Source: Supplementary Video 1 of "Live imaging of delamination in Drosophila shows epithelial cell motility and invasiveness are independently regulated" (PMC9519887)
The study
The authors film border cells, which arise from the follicle-cell layer surrounding the germline cells (oocyte and nurse cells), in egg chambers dissected from the ovary and cultured. They ask what cell properties are needed for cells to leave an epithelium, comparing wild type with mutants and drug treatment.

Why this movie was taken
It is the wild-type reference, with no mutation or drug. GFP (10×GFP driven by slbo-gal4) marks border cells; nuclei are tracked as areas lacking GFP. The medium contains the dye FM4-64. The upper panel is a merge, with GFP green to white and magenta most likely FM4-64 (colours are not stated); the lower panel appears to be GFP alone in grey. Anterior is left in the paper's figures, presumably here too. Confocal, 63× objective, sections 2.5 µm apart, one time point every 2 min for 2 h; the printed clock runs from 0 to 120 min. Whether frames are single sections or projections is not stated. No scale bar is visible.

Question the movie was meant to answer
How do wild-type border cells change over time in shape, movement and position relative to the epithelial layer and to each other?

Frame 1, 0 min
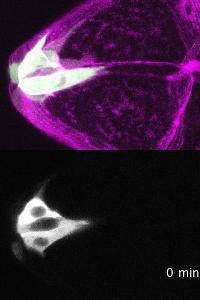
The border cells are still lodged in the follicular epithelium at the anterior tip of the egg chamber, but they are already polarised toward the germline. In this organ a thin follicle-cell layer encloses the nurse cells and the oocyte. From other work, two anterior polar cells secrete the JAK/STAT ligand Unpaired, which turns on slbo in neighbouring follicle cells. These round up around the polar cells, detach as a cluster and squeeze between nurse cells toward the oocyte, guided by PVR and EGFR ligands, with E-cadherin giving traction on nurse-cell membranes. The experiment asks how they leave an epithelium: which changes in shape, adhesion and movement free them from the layer.

Here the slbo-driven GFP fills a compact group whose broad base still sits in line with the FM4-64-outlined epithelium. A tapered, bright main protrusion enters the cleft between two large nurse cells, so invasion has begun before detachment. The merge, which seems to combine several sections, shows a second, dimmer process lying beside it along the nurse-cell membrane, so more than one cell may be probing the same path. Another pointed process from the opposite cell reaches sideways toward the epithelium, perhaps a competing protrusion or a remaining attachment. Two rounded GFP-poor areas are probably border-cell nuclei; the longer dim area between them may be the polar cells, because slbo-gal4 mainly marks the outer border cells (PMC8129793), or another nucleus. Weakly GFP-positive follicle cells flank the group, and one sits at the very tip of the chamber against its base, suggesting lower driver activity there.

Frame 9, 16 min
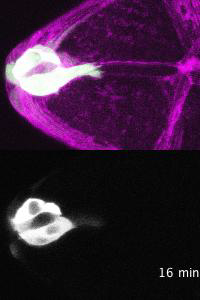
The border cells give up their sideways hold and concentrate on protrusions toward the oocyte, but the group has not detached. The cell nearest the side wall draws in its pointed process step by step over the first 8 min and rounds up. The faint GFP strand along the epithelium stays where it was; in the combined sections it is separate from the process from the start, so it belongs to a neighbouring follicle cell. Such quick rounding fits release of an adhesion followed by actomyosin contraction, though neither is labelled here.

The leading protrusion persists between the nurse cells. It narrows into a neck with a splayed tip by 16 min, probably as the tip explores the cleft, yet reaches no farther than at the start. The dimmer process beside it shortens over the same time. The cell that lost its side process bulges forward instead and briefly extends a small spike at 12–14 min. One GFP-poor nucleus appears to shift forward in the leading cell, but by 14 min two dim areas lie there, so a second cell may have entered the section. The body still sits at the anterior epithelium, so rounding and polarised protrusion precede exit.

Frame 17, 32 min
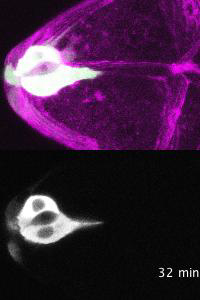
The border cells keep one bright leading protrusion in the cleft, and their rear begins to ease off the epithelium. The front is a cycle of trial and withdrawal: the protrusion shortens between 16 and 22 min while its tip splays into several points at 18–24 min, re-extends from 26–28 min, and by 32 min is a single taper reaching about as far as before. The dimmer process beside it turns out of the cleft by 26 min and points into the neighbouring nurse cell. The second bright cell pushes out a ragged forward lobe at 24 min but withdraws it by 26 min and rounds up, while brief side spikes also come and go. In other work, communication within the cluster, through Moesin and its kinase Misshapen, confines protrusions to the leader (PMC6718686); something like that may be happening here, though not strictly.

At the back, the bright rear edge gradually moves inward, leaving weakly GFP-positive cells at the anterior tip. Contact persists, so this is probably rear contraction or loosening adhesion, not detachment.

The forward nuclear shift suggested earlier did not last: one nucleus lies farther back by 22 min, its apparent size changing as it crosses the section.

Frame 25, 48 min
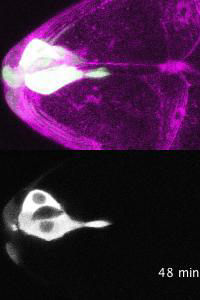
The border cells have loosened further from the epithelium but have not left it. Their ragged rear edge becomes smooth by about 40 min, and a dark gap opens between it and the weakly GFP-positive anterior cells. A small bright spot on the epithelial side is probably part of the GFP-positive cell at the anterior tip: in the combined sections that cell has grown brighter and still abuts the cluster, so cell-to-cell contact remains above or below the gap. Loosening on one side fits rear contraction as adhesions give way; myosin is not labelled.

The leading protrusion extends past its starting reach by about 44 min. By 46 min its tip swells beyond a thin neck, probably where it is squeezed between nurse cells. Yet the body barely advances, so this protrusion is not yet pulling the cells free. The dimmer process still pushes a broad lobe into the nurse cell at 42–46 min, then swings toward the cleft and tapers along it by 48 min, so a second cell is lining up on the leader's path.

The dim lens between the two bright cells keeps its shape, favouring a polar cell over a nucleus. The lower nucleus fades and returns in place, suggesting movement through the section.

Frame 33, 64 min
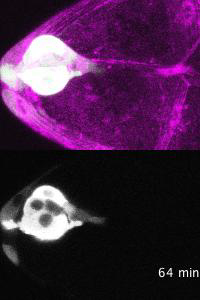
The border cells exchange one leading protrusion for another while the cluster stays joined to the epithelium. The dimmer cell's process, already in the cleft, runs along the leader's protrusion and reaches its tip by about 54 min. The original leader's protrusion meanwhile thins to a thread by 56 min and is a short stub by 60–64 min, and its cell body rounds up, as if actin-driven extension has given way to cortical contraction. The stub shortens in the combined sections too, so this is a real withdrawal and handover, with both cells sharing the path for several minutes. A nucleus shows at the base of the dim protrusion from about 58 min, so its cell body is following. GFP-poor areas rearrange abruptly in the grey section at 64 min while the nearby epithelium looks unchanged, so border cells are probably shifting within the cluster, not only passing through focus.

At the rear, a GFP-rich neck joins the cluster to the bright cell at the anterior tip by 54–56 min. The gap beside the neck widens, so most of the rear is freeing while one contact resists. The neck could be border-cell cytoplasm or the tip cell pulled toward the cluster. Neighbour exchange, in which border cells swap positions, is known from other work (PMC5382290).

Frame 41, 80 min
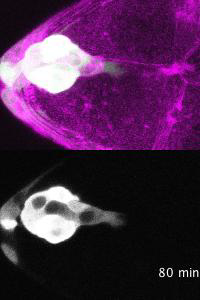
The border cells thin their last contact with the epithelium without breaking it, while a new leader takes over the front. The GFP-rich neck narrows sharply between 72 and 74 min and is faintest at 78 min, yet a fine GFP link still joins the cluster to the bright cell at the anterior tip at 80 min. The rear edge, ragged at 74–76 min, is smooth and rounded by 80 min, suggesting that most adhesions have given way and the cortex has rounded around one remaining contact. In the combined sections the tip cell and the cluster still overlap broadly, so contact may be wider than one section shows.

The old leader's stub disappears by 70 min. The dimmer protrusion belongs to a distinct cell, whose nucleus is visible at its base in the grey section from 68 min. Because this cell is dim in the combined sections too, the dimness probably reflects lower slbo-gal4 activity, or a thinner cell, more than depth. Its tip advances along the nurse-cell cleft and its nucleus begins to follow, but the cluster rear does not: the group lengthens, so release has not yet become migration. The central dim lens persists, still consistent with a polar cell.

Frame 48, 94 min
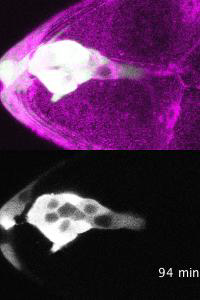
The border cells begin moving as a group, and the rear follows the front for the first time. The leader's protrusion lengthens in two steps, up to 84 min and again from 88 min, while the rear is drawn into a point toward the GFP-bright cell at the anterior tip. That point pulls back between 88 and 90 min, and the front's second step comes with this release. Fine GFP threads still span the gap at 90 min and grow fainter by 94 min. The stepwise release suggests that tension along the cluster overcame residual adhesion. The leader's nucleus moves forward almost as far as the tip, so its cell body is advancing behind the broadened protrusion.

Five nuclei now surround the dim central lens, strengthening its reading as polar cells, although some nuclei probably came into focus as cells rearranged.

A follower cell sprouts a small side spike at 84 min, which becomes a thick, slightly rear-pointing protrusion by 94 min. Leader dominance is therefore incomplete; this protrusion may be exploring or gripping the nurse cell.

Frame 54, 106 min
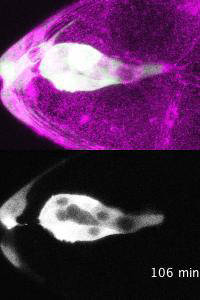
The border cells now detach in the grey section and travel as a streamlined group, with one cell clearly in the lead. The follower's side protrusion collapses first: it is a blunt corner by 96–98 min and a rounded bulge by 100 min, then merges into a smooth flank. It was therefore transient, perhaps an exploratory or gripping attempt pulled in by cortical contraction or suppressed by the leader.

The leader's tip splays at 98 min, sharpens by 102 min and pushes on toward the next nurse-cell junction. Its nucleus advances at least as far as the tip, so the cell body is moving and not just stretching. The rear creeps until 100–102 min, then speeds up, but covers less ground than the front, so the group stays long. The last GFP thread reaches almost to the cluster at 100 min, but by 106 min it is a short remnant on the epithelium. Loss of this restraint probably helps the front's pull move the group. In the combined sections a GFP-positive follicle cell still overlaps the cluster's rear flank at 106 min, so contact at another depth is possible. The dim polar-cell lens, still enclosed, lies along the migration axis.

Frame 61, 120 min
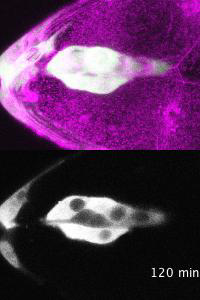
The border cells carry on as a detached cluster, but now the cell bodies move up while the front nearly stalls. The overlap between the cluster's rear flank and a GFP-positive follicle cell, still present in the combined sections at 112 min, opens into a dark gap at 114 min, so separation through the imaged depth comes several minutes after the last thread parts.

The leader's tip stays around the nurse-cell junction outlined by FM4-64, forking or blurring at times. Its nucleus moves steadily into the protrusion, which becomes shorter and thicker, and the other trackable nuclei advance about half as far. The rear hardly moves until about 110 min, then follows by about a third of the leader nucleus's advance. This fits a gripped front with contraction behind it, though the junction may also be a tight passage that slows the tip.

The polar-cell lens moves with its carriers, and a faint division across it at 112 min supports two cells. From 112 min a dim strand runs back from it between two border cells, tapering the once-rounded rear and projecting slightly beyond it by 120 min. This is probably a trailing polar-cell process, or else a seam between border cells. Weakly labelled polar cells could therefore still drag on the epithelium, although no connection is visible across the gap.

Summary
Border cells leave the follicular epithelium by combining forward invasion between nurse cells with gradual release of their rear. In other work, JAK/STAT signalling from polar cells specifies them, guidance receptors direct them toward the oocyte, and E-cadherin gives traction. At 0 min they are polarised, with a bright protrusion and a dimmer one beside it in the nurse-cell cleft, but a broad base in the epithelium. By 8 min a lateral process has been drawn in, and from about 40 min a gap opens behind the cells. A GFP-rich neck still joins them to a GFP-positive cell at the anterior tip at 54–72 min. The first leader's protrusion collapses by 70 min; the dimmer cell, which wandered into a nurse cell at 26–46 min, shares the cleft by 54 min and takes over. The neck thins at 74 min, but fine links persist to about 100 min. From 80–94 min the leader lengthens and the rear begins to follow; by 106 min the links in the grey section are gone, and by 114 min a gap shows in the combined sections too. By 120 min the cell bodies have moved up behind a stalled tip, with the polar cells, as I read the dim central lens, still enclosed.

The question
The movie answers this partly. Shape and movement are clear: border cells go from a wedge in the epithelium (0 min), to a rounded, attached group (32 and 64 min), to an elongated group with one leader (94 min), to a streamlined detached cluster (120 min). Protrusion starts long before exit, and rear release is stepwise. Relative positions also change: the dimmer cell protrudes from 0 min, replaces the first leader at 54–64 min, and its nucleus sits at the front from about 68 min, while the others stay around the central lens. Other individual paths before about 70 min are uncertain, because nuclei enter and leave the section. Forces and adhesion molecules are not shown, overlap in combined sections does not prove contact, and one egg chamber cannot show how typical this is.

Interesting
The cell that finally leads is dimmer than its neighbours, and its process is present from 0 min. It may have lower slbo-gal4 activity, so leadership may not require the highest slbo expression. I am fairly sure of the dimness, which shows in the combined sections too, less of its cause; endogenous Slbo staining with a ubiquitous reference reporter, in three dimensions, would test it.

GFP rises steadily in follicle cells left at the anterior tip, several-fold over 2 h. Because it also rises in the combined sections, drift into focus is unlikely to explain it all; late response to Unpaired or accumulation of stable GFP fits better. GFP in a slbo-mutant egg chamber from the same study also brightens over 1 h, which favours plain accumulation. A destabilised slbo reporter or STAT reporter in full stacks would separate these.

A dim strand trails from the polar-cell lens through the rear at 112–120 min. Polar cells might keep the last epithelial attachment, although a seam between border cells could look similar. My confidence is low; a polar-cell membrane marker with E-cadherin imaging, then laser cutting of the strand, would show its identity and whether it bears tension.

